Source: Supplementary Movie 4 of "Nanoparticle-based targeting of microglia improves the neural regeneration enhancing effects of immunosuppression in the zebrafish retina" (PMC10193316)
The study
The authors kill rod photoreceptors in living zebrafish larvae and test how the immunosuppressant dexamethasone (Dex), free or coupled to dendrimer nanoparticles, affects microglia and retinal regeneration.

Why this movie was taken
It is one of four conditions (untreated, Dex only, rod ablation only, rod ablation plus Dex); this one is ablation plus Dex. Rods express a YFP-nitroreductase fusion (yellow), which makes them sensitive to the prodrug metronidazole. Microglia/macrophages carry membrane-targeted tdTomato, shown in cyan. Larvae got metronidazole for 24 h from 5 days post-fertilization, then it was removed and 2.5 µM free Dex was added; imaging began about 12 h later. Single panel, live adaptive-optics lattice light-sheet microscopy of the retina in an anaesthetised larva. The inner nuclear layer is to the right of the yellow rods. Volumes were taken every 30 to 180 s in this series; the exact interval and scale for this file are not given.

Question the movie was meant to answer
How do microglia/macrophages look and behave near the rods when Dex is given after rod ablation has been induced?

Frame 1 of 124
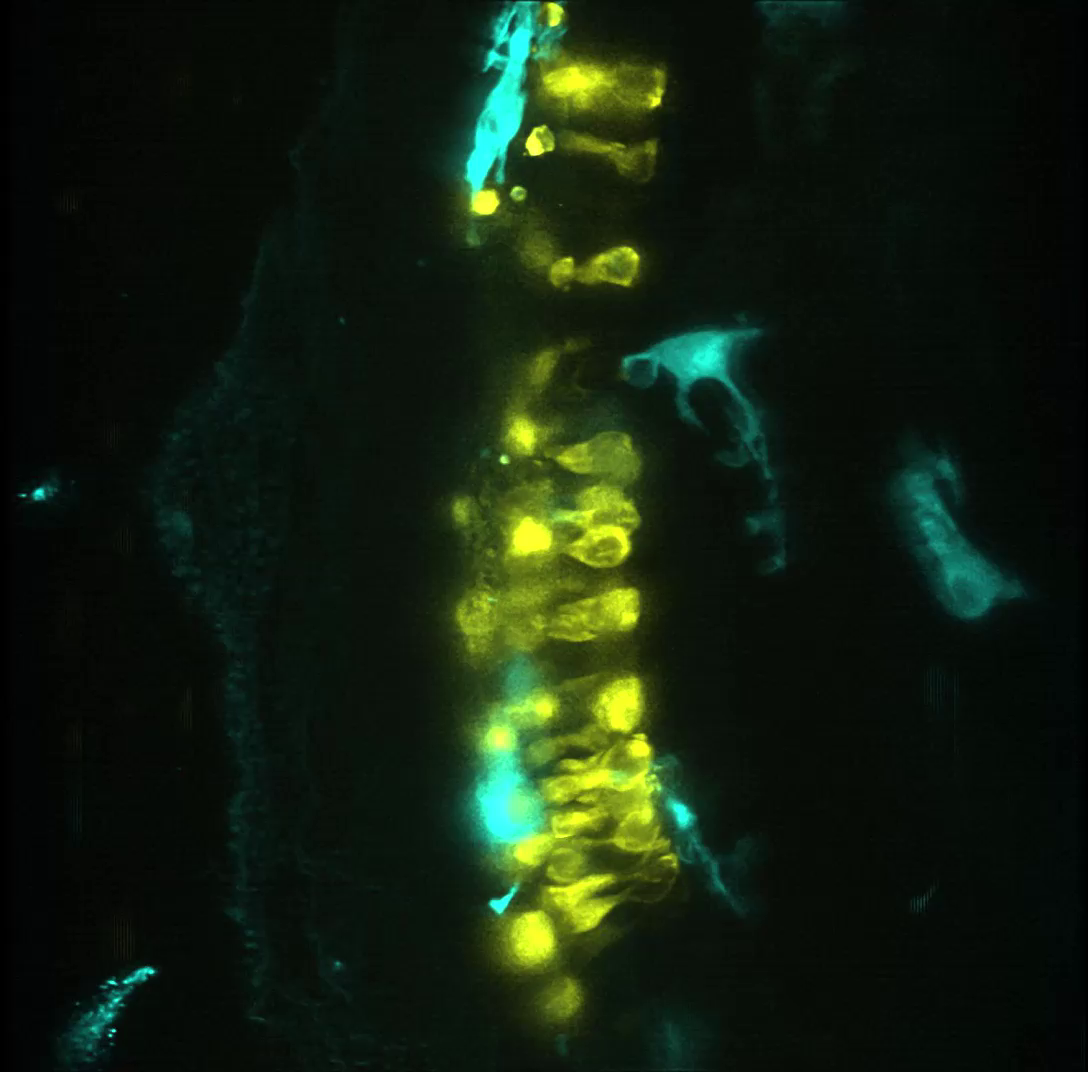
The rods stand side by side in the outer retina, their outer segments toward the pigment epithelium and their rounded somata facing the inner nuclear layer. Microglia normally survey the retina with motile processes and clear dying cells, and in zebrafish their inflammatory signals also influence how Müller glia replace lost neurons (PMC9472244). Here nitroreductase in the rods has converted metronidazole into a DNA-damaging toxin. Dex, which acts through the glucocorticoid receptor to dampen inflammatory transcription, arrived only after killing began, so the movie tests how already alerted phagocytes behave under it.

Rod death is under way but incomplete. Gaps break the row, and bright YFP-filled spheres, probably rounded-up rods or fragments, lie mostly on the outer-segment side, while other rods keep an elongated body with a dark nucleus ringed by YFP. tdTomato-positive cells flank the layer on both faces. On the outer side, one elongated cell abuts YFP debris and another bulky cell overlaps bright rod material, though overlap alone does not prove engulfment. On the inner side, a branched cell extends a process with a ring-shaped tip into a rod gap, possibly a phagocytic cup, and a thin cell touches the somata. Deeper in the inner retina lies a further large, stout and little-branched cell containing a rounded compartment, either its nucleus or a vacuole. A single frame cannot show whether they are patrolling, arriving or feeding.

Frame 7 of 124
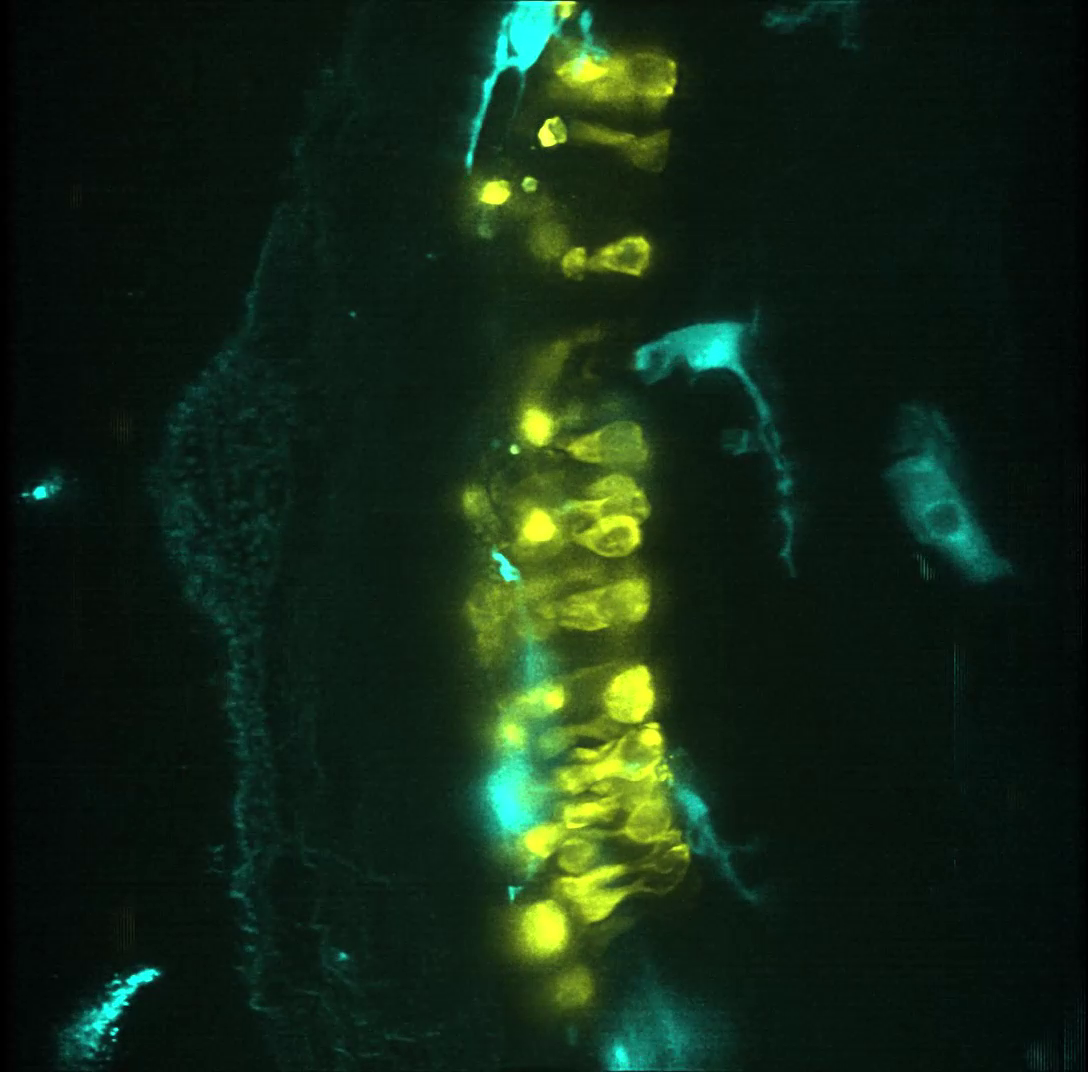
The phagocytes are remodelling their processes, and one is withdrawing, while rods change little, so Dex has not frozen microglial motility. The elongated cell on the outer-segment side pulls its bulk back along the rod layer, thinning to trailing processes, and leaves the YFP sphere it had abutted behind, apparently intact. That contact was therefore not completed engulfment; the cell may have probed and moved on, or part of it may have shifted out of the imaged depth.

On the inner side, the branched cell keeps its soma at the rod gap. Its shorter looping arm is lost early while the long arm persists, with its side branches reshaping, a turnover probably driven by local actin assembly and retraction. The ring-shaped tip persists, then looks less rounded, with no YFP evident inside, so the phagocytic-cup idea remains unproven. Deeper in, the stout cell puts out ragged processes at one end, and its round, dark compartment shifts from the opposite end toward mid-cell. That could be the nucleus or an ingested body, which a membrane marker cannot tell apart. A small new tdTomato-positive process appears among the outer segments, probably from a cell outside the imaged volume. Without an ablation-only comparison, none of this can be credited to Dex.

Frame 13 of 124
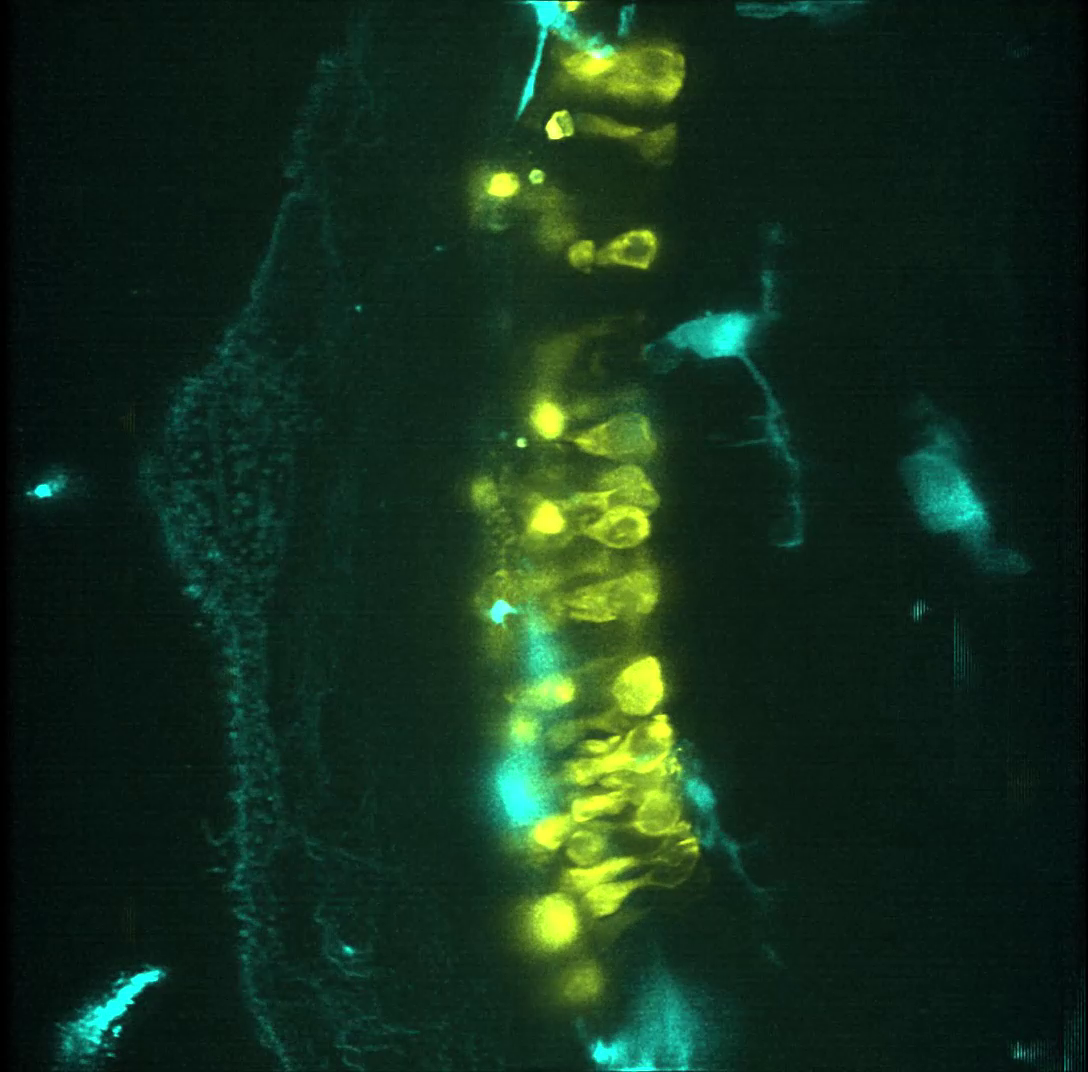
The phagocytes keep sampling the tissue from nearly fixed somata, and their processes turn over without visibly removing a rod. The branched inner-side cell first sends a thin side branch toward the rod somata, which spreads into a broader, curled tip and then thins to fine filaments before reaching them. It then puts out a new knob-tipped process from the opposite side of its soma. This looks like exploratory extension and retraction, probably actin-driven, rather than directed migration. Its ring-shaped tip stays at the rod gap, still without YFP inside, so feeding remains unproven. The stout cell deeper in the retina loses the outline of its dark compartment and becomes diffuse while staying bright, as if sliding through the imaged depth.

On the outer-segment side, the elongated cell finishes withdrawing its trailing process, then extends a slender one back toward the debris, so its retreat was not a lasting departure. The small process among the outer segments elongates, breaks into two pieces in view and ends up nearer the bulky cell; it may belong to that cell rather than to one outside the volume. The YFP spheres persist, so clearance is slower than probing here.

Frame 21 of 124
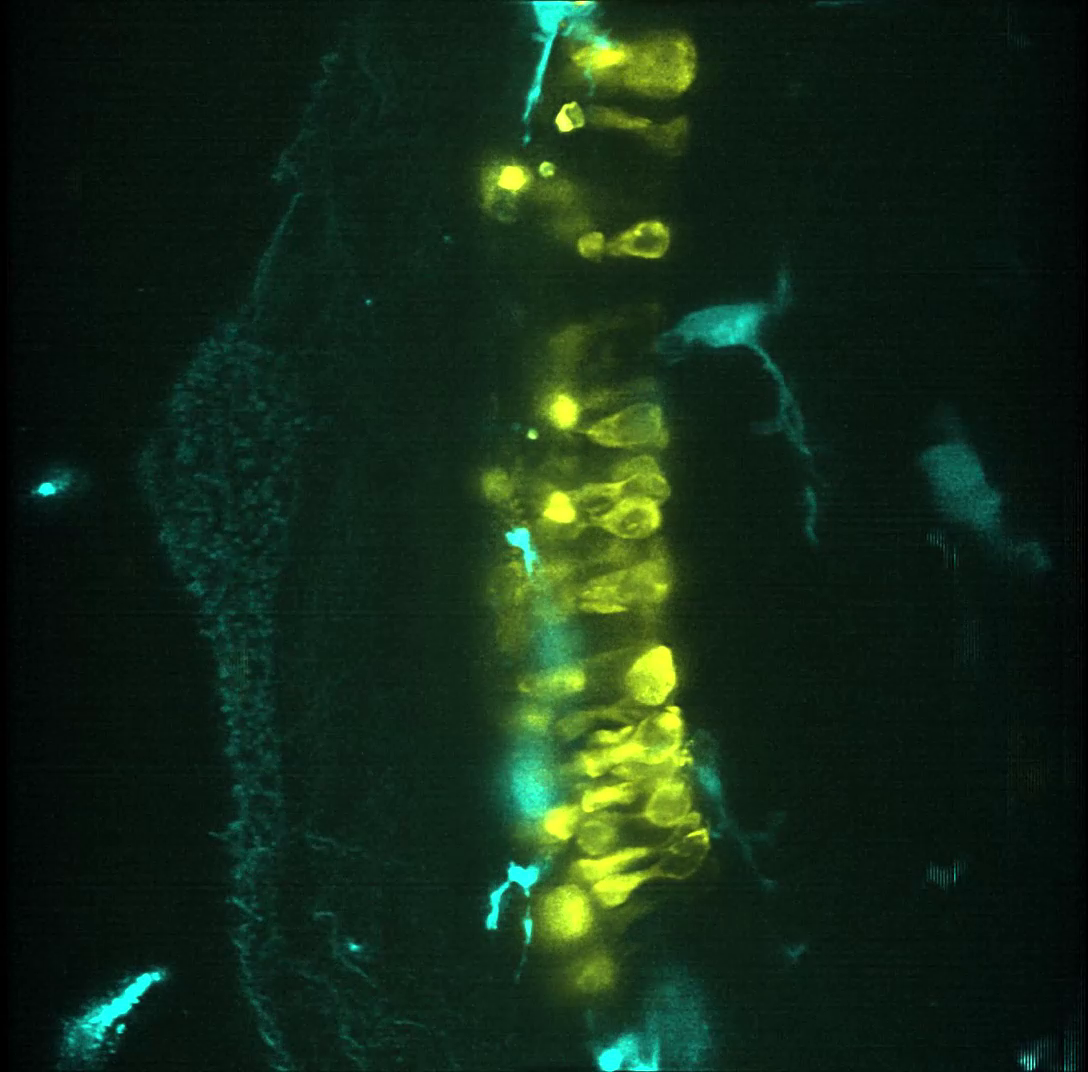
The phagocytes on the outer-segment side are now the most active, probing along the layer of debris while their cell bodies stay put. Around the bulky cell, sharp tdTomato-positive processes appear at both ends. One group forms, splits and shrinks among the outer segments, then ends as a short branched piece close to a YFP sphere. The other emerges beside the debris at the opposite end and grows into a forked arm. Both probably belong to the bulky cell, whose blurred body lies out of the focal plane, so the "breaks" may be arms passing through the imaged depth.

The elongated cell pulls its slender process back, then regrows it longer toward the YFP spheres, stopping just short, which fits repeated sampling. On the inner side, the branched cell loses its hooked tip and its long arm thins, and the stout deeper cell dims to roughly half its earlier signal. The rods and most YFP spheres persist. One YFP body beside the bulky cell dims, but the cell's own haze dims with it, so a shift in depth explains this as well as uptake would. This vigorous motility still brings no clear-cut clearance.

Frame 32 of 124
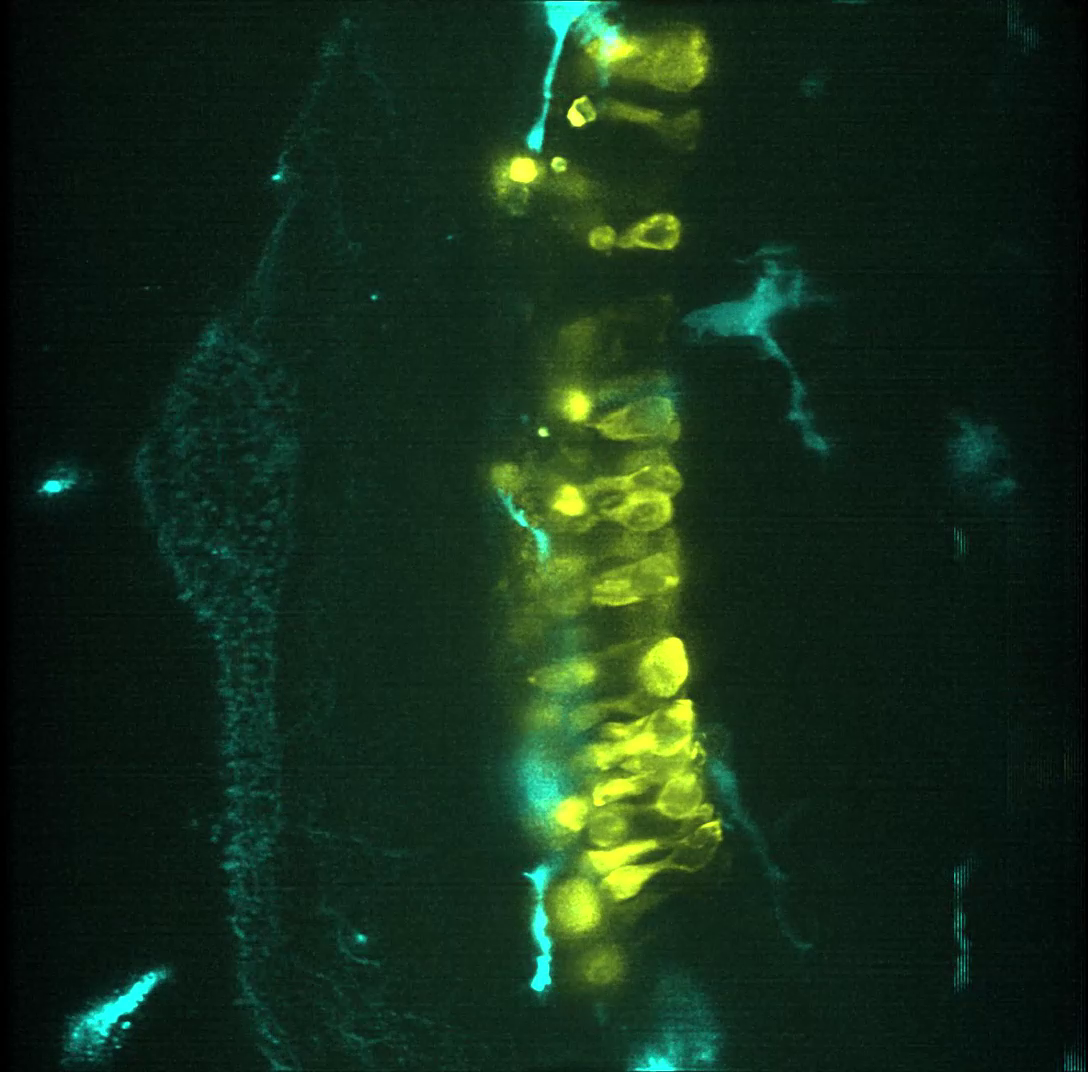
The phagocytes are shifting from many short probes to fewer arms beside the dead-rod debris. On the outer-segment side, the forked arm first swells into several lobed branches. Its branch away from the rods then shrinks to knobs and disappears, while the one beside the YFP spheres lengthens into a single straight process. The cell may stabilise the branch that meets debris signals or adhesive surface, though chance turnover could look the same.

The other process among the outer segments broadens, forks, then thins with its tip at a dim YFP sphere. The elongated cell's process briefly splits, then ends in a swollen tip almost at a bright one. Both spheres remain.

On the inner side, the branched cell loses its ring-shaped tip with no YFP taken up, weakening the phagocytic-cup idea. It shortens its long arm and spreads a filament-edged fan away from the rods. The stout deeper cell fades to a faint remnant without travelling across the field, so it is probably leaving the imaged depth rather than dying. From about frame 29 a dim tdTomato-positive patch appears at a nearby rod soma while the branched cell is still at its gap, so it probably belongs to another cell.

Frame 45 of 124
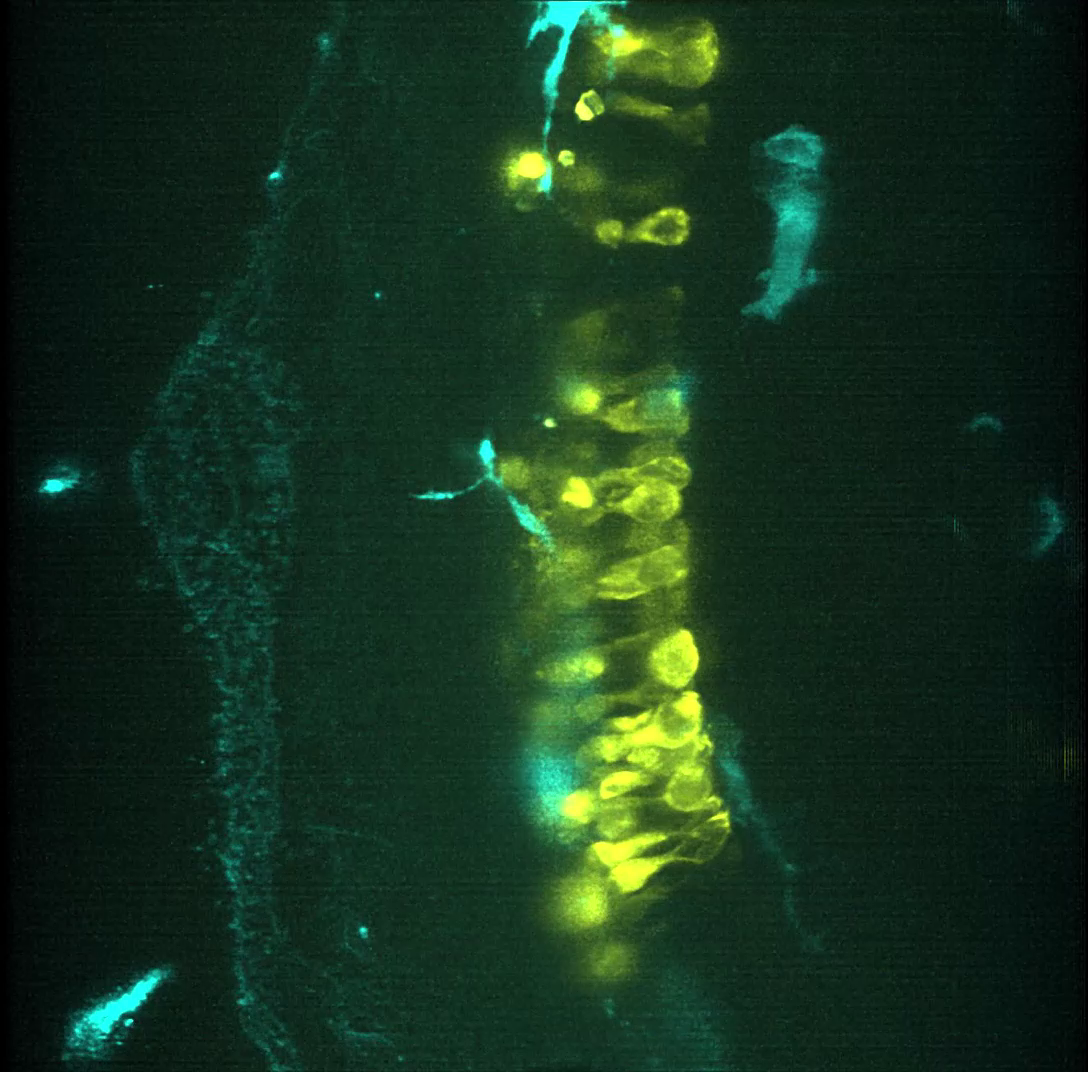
The inner-side branched cell switches from probing in place to moving its body, the clearest displacement so far. It first shortens its long arm and compacts, then pushes out a broad fan along the inner retina and flows into it, ending as an elongated body with short trailing processes. Its centre shifts by more than half a rod length relative to the rods, mostly parallel to their layer. Late in the move it briefly extends and withdraws an arm toward the rods, with no YFP inside. Actin-driven protrusion with rear contraction would explain this sequence; whether a signal guides it is unknown. The separate patch at the rod soma grows brighter as the cell leaves.

On the outer-segment side, the straight arm beside the debris forks, collapses into lobes, shrinks to a thin tether with a knob and disappears, so contact with debris did not hold it in place for long. The other outer process keeps its arm by the dim sphere but grows a new one away from the rods. The elongated cell's process thins and now reaches alongside the bright sphere, while a second, shorter process grows nearby. The bright and dim spheres persist, so contact still does not mean clearance, although some other YFP bodies blur and dim without a visible phagocyte entering them.

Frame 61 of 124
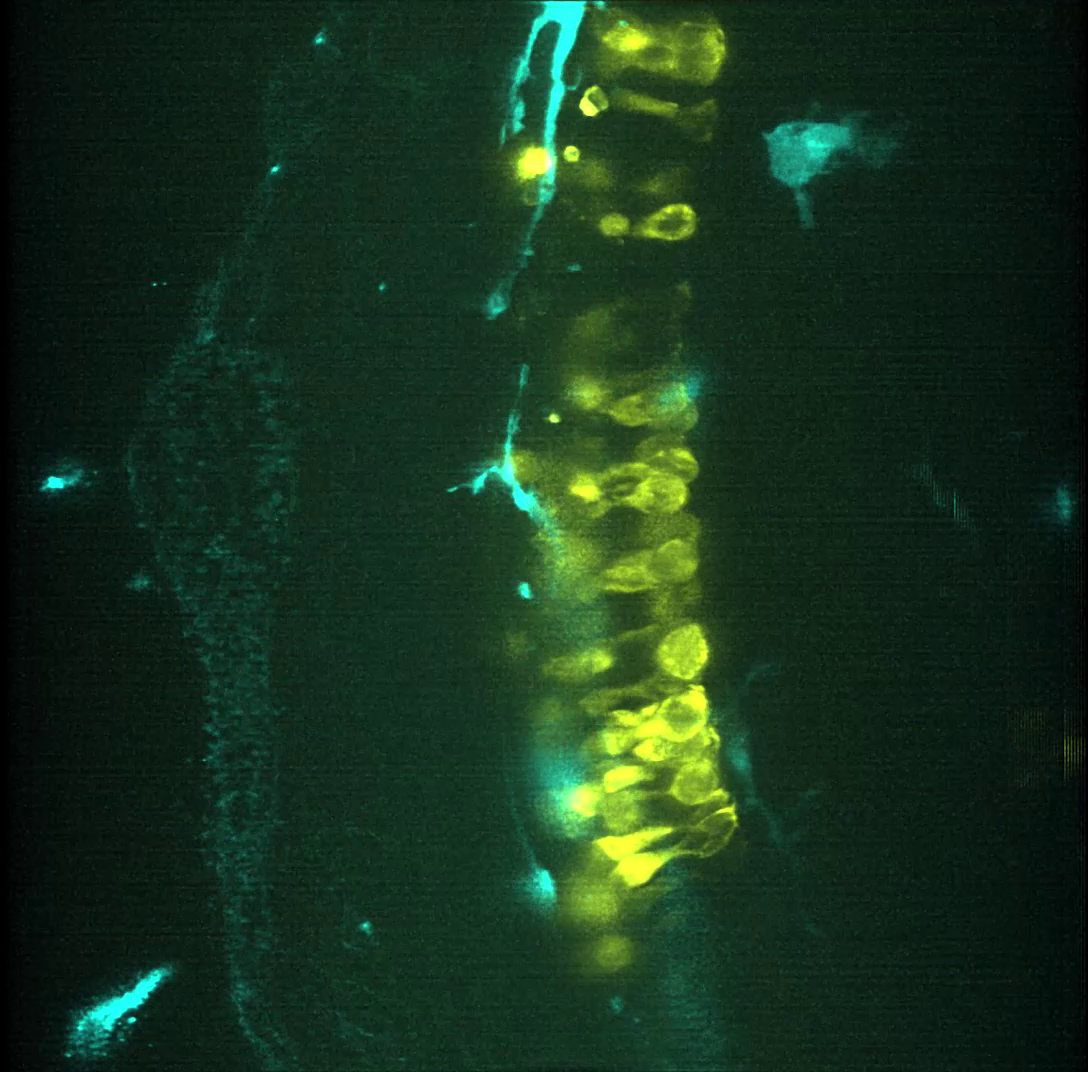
The phagocytes on the outer-segment side are extending their reach along the debris, while the inner-side branched cell, its body still shifting along the layer, turns its protrusions deeper into the retina. The elongated cell lengthens a second arm, so its arms now flank the bright YFP sphere. The first arm briefly holds a small side branch toward the rods, then sends a thin, bulb-tipped process well past the sphere. That looks more like surveying than feeding, since the sphere persists.

The process by the dim sphere repeatedly shortens and regrows its outward arm, then late on extends a fine arm toward the elongated cell's advancing tip. A gap remains, so contact or mutual avoidance is only a possibility. The bulky cell probably regrows an arm beside the debris, thinning to a knob on a tether.

The branched cell retracts its tail, rounds up and spreads broad sheets away from the rods; an early process toward them is withdrawn. Its protrusive side has changed before its direction of travel, so it has probably repolarised. Across the layer, motility remains high without visible engulfment. The large YFP body beside the debris arm keeps losing definition, which fits a slow shift out of focus.

